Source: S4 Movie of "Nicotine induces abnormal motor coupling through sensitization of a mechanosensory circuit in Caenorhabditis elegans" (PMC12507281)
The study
The authors expose young adult hermaphrodite worms to nicotine (usually 1 mM for 3 h), move them to nicotine-free agar plates with a thin layer of E. coli OP50, and film how they crawl. They compare wild type with mutants, including mutants in nicotinic acetylcholine receptor genes, and also study the neurons involved.

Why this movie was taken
It shows an acr-16 mutant after nicotine exposure (label "acr-16 +nic"). acr-16 encodes an α7-like nicotinic acetylcholine receptor subunit. It is one of a set with wild type and acr-16, each without and with nicotine. Single panel, greyscale, no fluorescent marker: a dark worm on a pale background with a circle drawn around it (its meaning is not stated). "1X" is probably playback speed. The movie is said to cover three consecutive cycles of the defecation motor program, a rhythmic set of body muscle contractions about 45 s apart. No clock or scale bar is visible in the frames supplied.

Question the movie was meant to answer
How does a nicotine-exposed acr-16 mutant move over three defecation cycles, and does its movement bear any relation to them?

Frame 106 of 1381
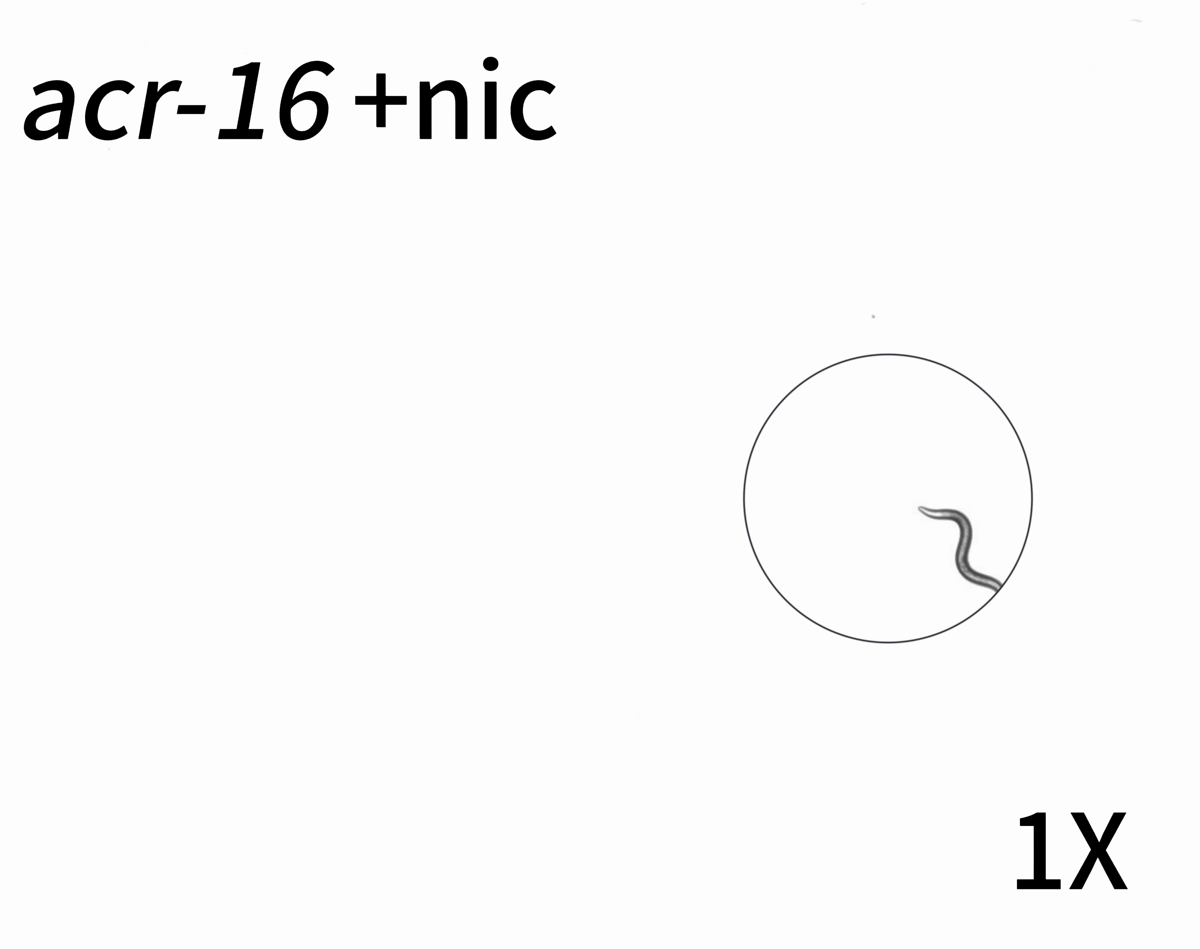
A *C. elegans* hermaphrodite crawls by passing alternating dorsal and ventral bends along its body: cholinergic motor neurons excite the body wall muscle on one side while GABAergic neurons relax the other. ACR-16 forms a nicotine-sensitive, levamisole-insensitive acetylcholine receptor in that muscle (expressed there alongside the levamisole type, PMC7725692) and is also found in some neurons. This mutant therefore tests which nicotine effects need ACR-16.

A second, slower rhythm runs in the gut. In other work, intestinal calcium waves every 45–60 s (PMC9120479, PMC4657007) trigger posterior body contraction through released protons, and the neuropeptide NLP-40, acting on AVL and DVB, drives expulsion; an anterior contraction comes at about the same time as expulsion. The experiment asks whether locomotion after nicotine is tied to this clock.

The movie opens at ten-fold speed. The mutant crawls steadily with its pale, tapered end leading, so that end is the head; it covers nearly four body lengths in about 35 s (taking playback as 30 frames per second), about 0.12 body lengths per second, without a visible reversal. Its muscles thus contract alternately without ACR-16, with no coiling or hypercontraction. Playback has now dropped to real time inside a two-fold magnified circle, whose edge cuts off the tail.

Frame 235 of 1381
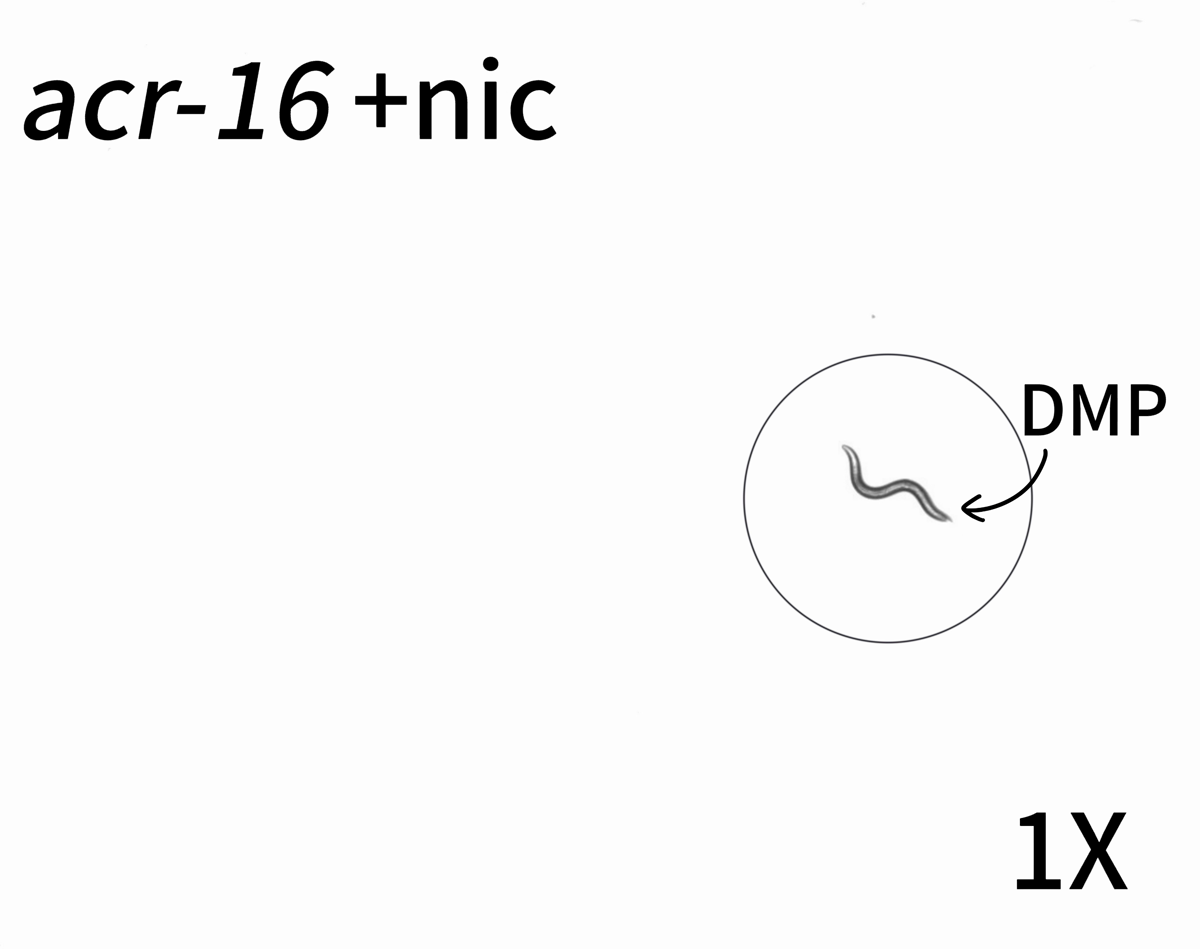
The mutant crawls straight into an author-marked defecation motor program (DMP), the first labelled here. Through the whole approach it moves headfirst without pause or reversal, about two-thirds of a body length in 4.3 s, or 0.15 body lengths per second, speeding up slightly toward the mark. Opposite bends keep passing along the body, so the motor circuit and remaining muscle receptors propel it after nicotine without ACR-16.

The arrow points to the trailing end, which is the tail. There, intestinal calcium release is probably engaging the posterior muscles: the finely tapered tail of a moment earlier has begun to look blunt, although body length is still close to its earlier value. The label therefore seems to mark the start of the program, not its completion, and no expulsion can be seen. The rest of the body keeps its crawling wave, so the onset has not collapsed the locomotor posture.

This gives a reference point for the cycle. The worm was already moving before it, at roughly its earlier pace or a little faster, so the defecation step did not start this bout. Whether its speed or direction changes afterwards remains open.

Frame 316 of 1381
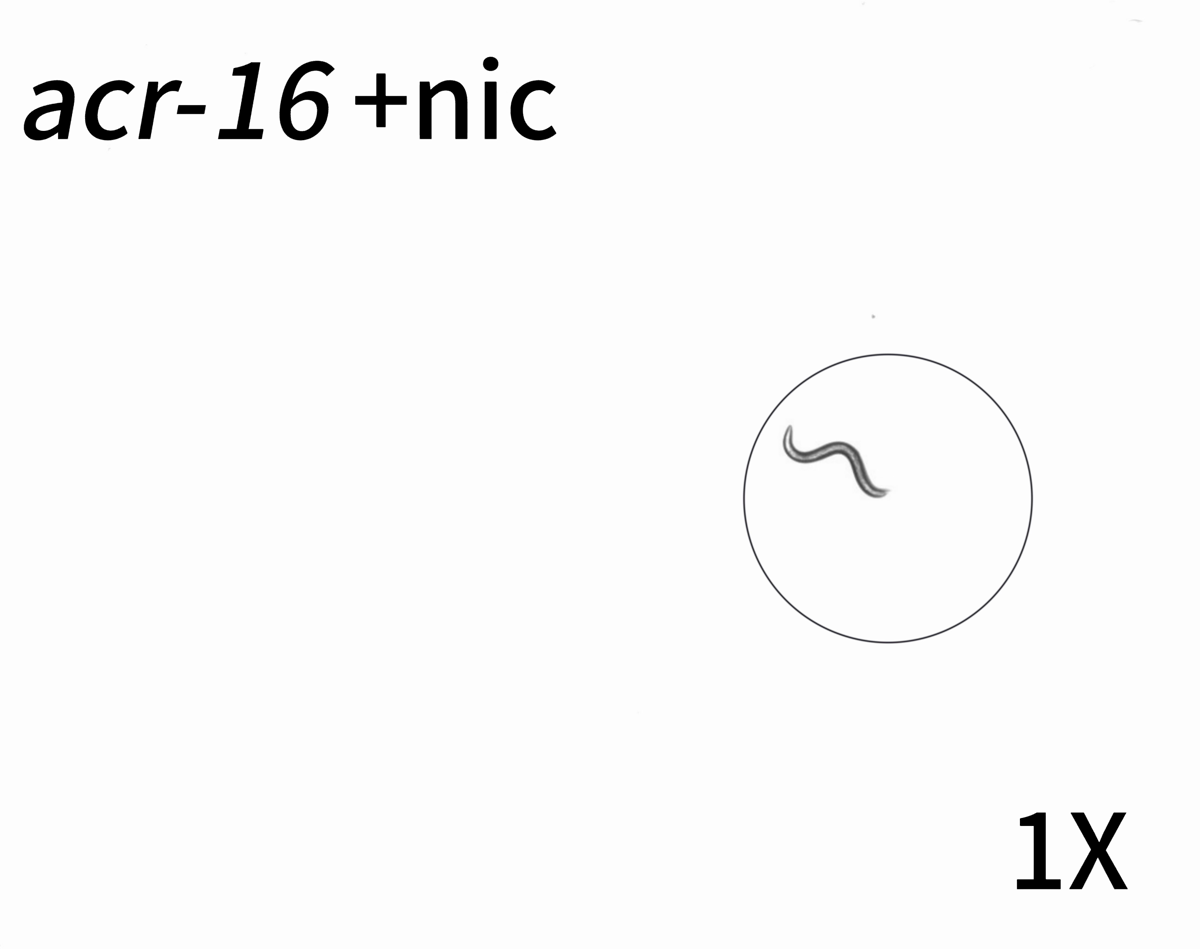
The posterior body contraction plays out while the mutant keeps crawling headfirst. Over the labelled 2.7 s its body shortens by about 4–5%, shortest around 1–2 s after the mark, and the tail stays thick and blunt before its fine tip returns. Rear body wall muscles on both sides have therefore probably contracted together and begun to relax, the response expected when intestinal protons reach them. Neither anterior contraction nor expulsion can be told apart here.

Forward movement continues throughout. The body slides along its own track: the tail now curves where a mid-body bend lay at the DMP, and a mid-body bend occupies the head's former place. Waves are passing from head to tail with little slip, probably driven by command interneurons that engage the B-type motor neurons, and the remaining muscle receptors suffice without ACR-16.

Speed dips from about 0.19 to 0.11 body lengths per second as the tail contracts, then recovers to about 0.17. The worm neither stops nor backs up. In other work, worms often back up between the posterior contraction and expulsion, in about half of cycles (PMC4657007), so one cycle without it is not unusual.

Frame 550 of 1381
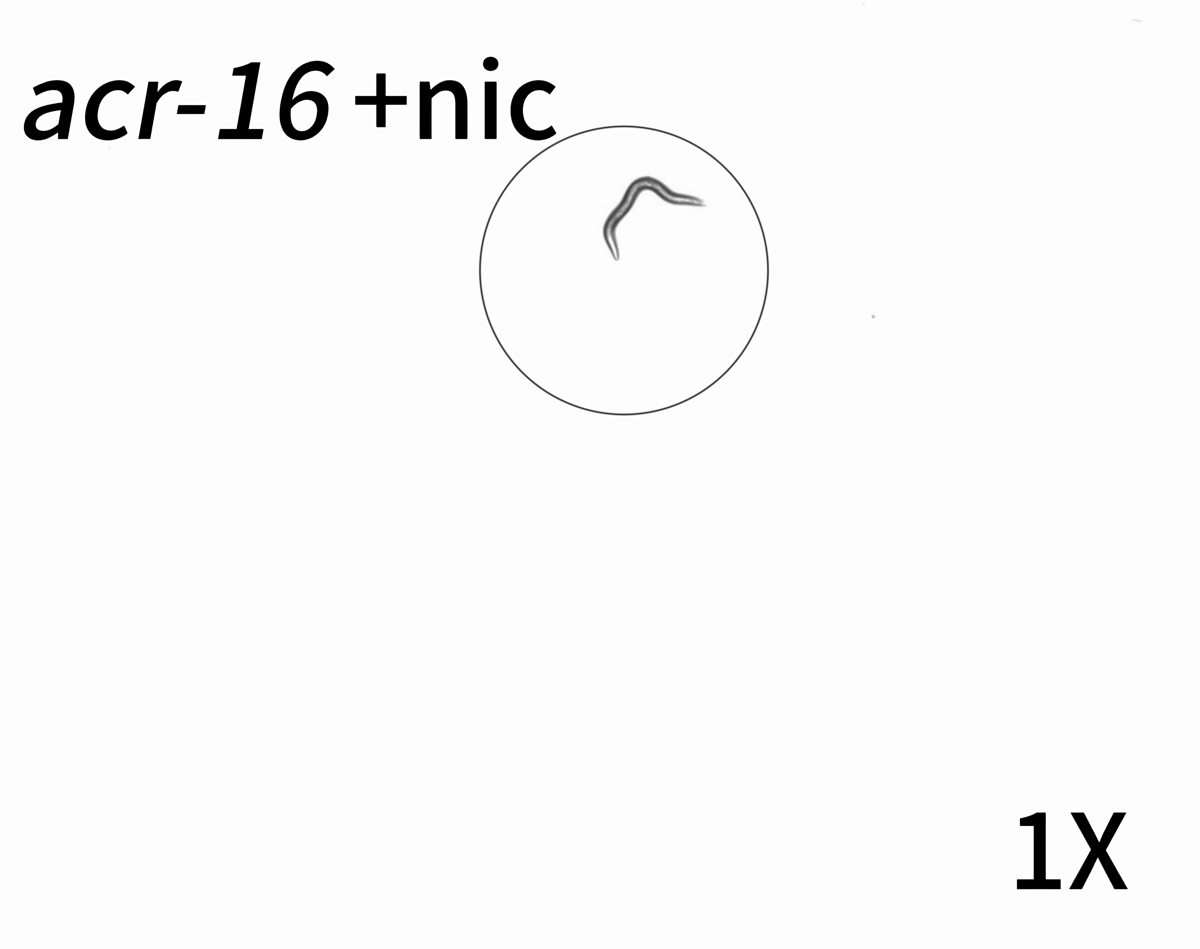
The mutant spends the rest of the cycle crawling forward in bouts while it steers onto a new heading. After the DMP its tail slides on for about 2 s and then almost stops for about 1 s, a short pause with no visible reversal, although the head is outside the magnified circle. Playback then runs ten times faster for about 49 s, so the large jump in position is not a burst of speed: the worm travels a little over four body lengths at a mean of 0.09 body lengths per second, below its pace around the DMP.

Within that stretch its drive fluctuates. Bouts at up to 0.2 body lengths per second alternate with slow spells of roughly 7–11 s. Two deep head bends turn the path, each followed into the new direction by the body, so head and neck muscles probably steer it during forward crawling; no omega turn occurs. Once, about 50 s after the marked DMP, it slips back by about a tenth of a body length.

These several speed changes fall at different phases without a marked DMP, so most of the variation in forward drive has no obvious tie to defecation. The rounded, pale head again leads.

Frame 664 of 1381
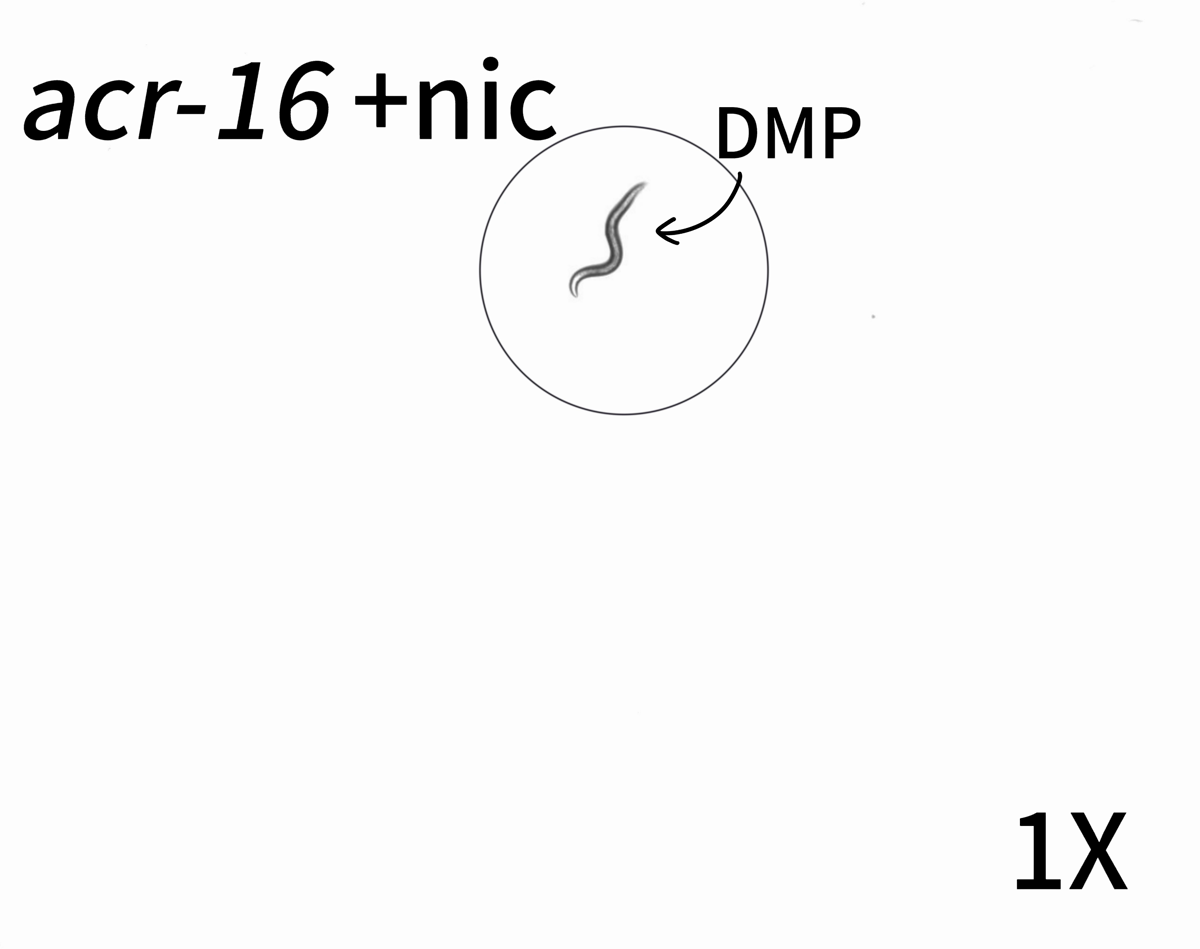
The mutant reaches its second marked DMP while still crawling forward without a stop. Its tail now lies where the mid-body bend was and its mid-body where the head was, so waves still pass from head to tail with little slip. It advances about 0.3 body lengths in 3.8 s, or 0.085 body lengths per second. That is close to its average over the preceding minute but only about half the pace on approach to the first DMP. Its speed rises gently, from about 0.04 to 0.1, so forward drive is not falling as the gut cycle comes round.

The two DMP marks are about 58 s apart in real time, once the accelerated stretch is counted. In other work the cycle lasts about 45 s (PMC9120479) or 50–60 s (PMC4657007), so the intestinal pacemaker is probably keeping an ordinary pace without ACR-16.

The tail tapers finely and body length is near its earlier value, so the posterior contraction has not developed yet, as expected if the label marks its start. Differences in approach speed between the two cycles suggest that the clock does not impose a fixed speed before defecation.

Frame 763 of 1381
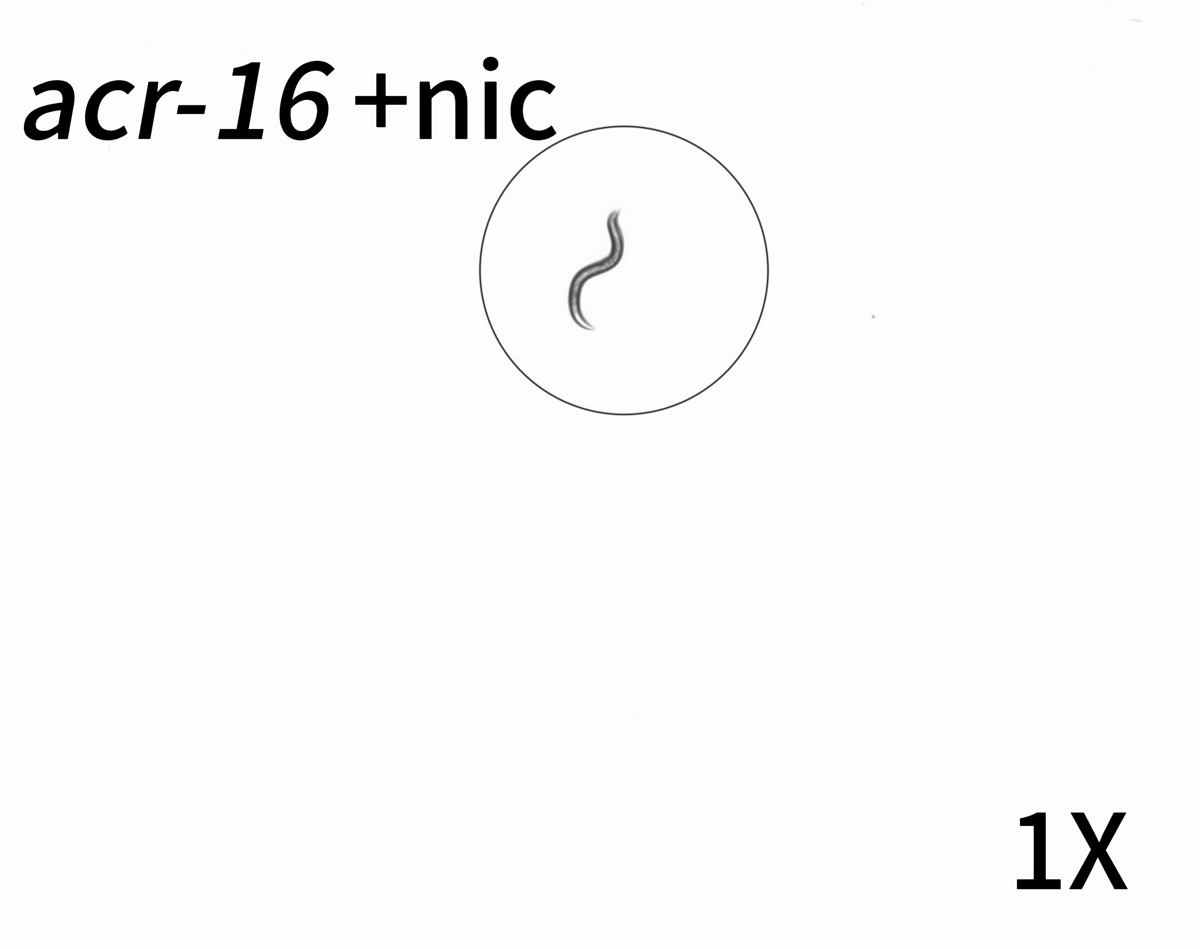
The posterior contraction runs its course and the mutant's forward crawl nearly halts with it, then resumes. Over the labelled 3.3 s the tail thickens and turns blunt before tapering again, and the body is about 2–4% shorter in the second after the mark, a smaller shortening than at the first DMP. Forward speed falls from about 0.1 to 0.02 body lengths per second at about 2 s, then climbs back toward 0.1 as the tail relaxes.

The worm never moves backward: the tail slides into the bend just behind its old position and the head pushes into a new opposite bend, for a net advance near 0.2 body lengths. Simultaneous contraction of posterior muscle could briefly hinder the travelling wave, or the forward circuit could be inhibited for a moment; this movie cannot separate them.

The first DMP showed a similar but shallower dip, so brief slowing during the contraction has now appeared twice. This is a matter of seconds and is distinct from a lasting dwelling-like state. In other work, backing between the two body contractions and forward movement after expulsion are coordinated with the DMP (PMC4657007); here only the return to forward movement is seen, without reversal or surge.

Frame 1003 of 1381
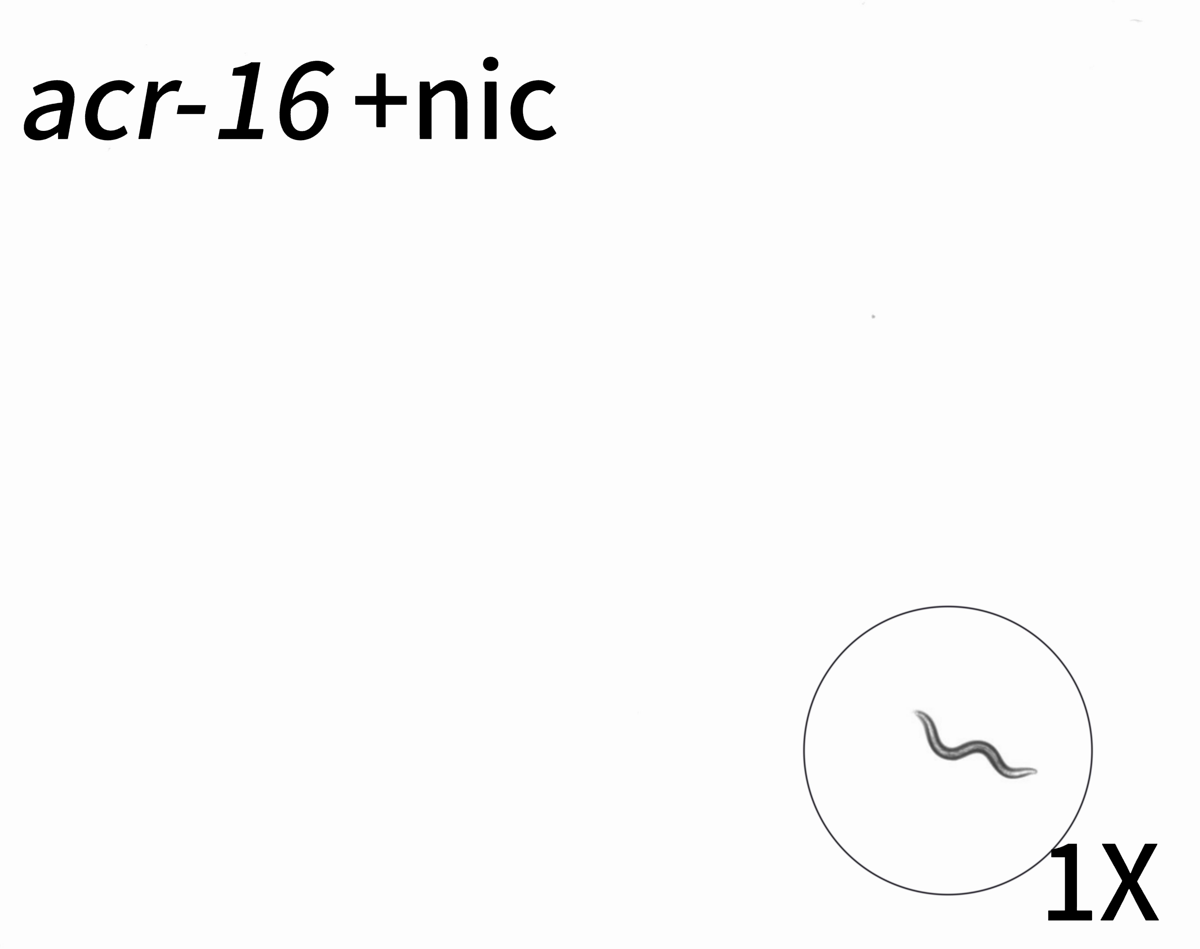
The mutant makes a long forward run in one broad arc. It first continues at about 0.1 body lengths per second after the second DMP, turning smoothly by its head bends. Playback then speeds up ten-fold for about 52 s, which accounts for the large change of place. In that time the worm covers nearly seven body lengths, with net distance almost equal to path length and no visible reversal, at a mean of 0.14 body lengths per second. That is about 1.5 times its mean over the accelerated part of the previous cycle, not a several-fold surge.

The run is also steadier than before: speed stays mostly between 0.1 and 0.2 body lengths per second, without the slow spells, deep turns or backward slip of the previous cycle. Forward command drive has probably stayed high, as in a roaming-like bout. Regular opposite bends show that muscle without ACR-16 supports sustained crawling after nicotine.

Over the last few seconds the pace drops to about 0.05–0.1. It is now about 58 s after the second DMP, a whole first cycle later, and no new DMP is marked. Because the two cycles differ in steadiness and turning, they do not show one repeated speed profile.

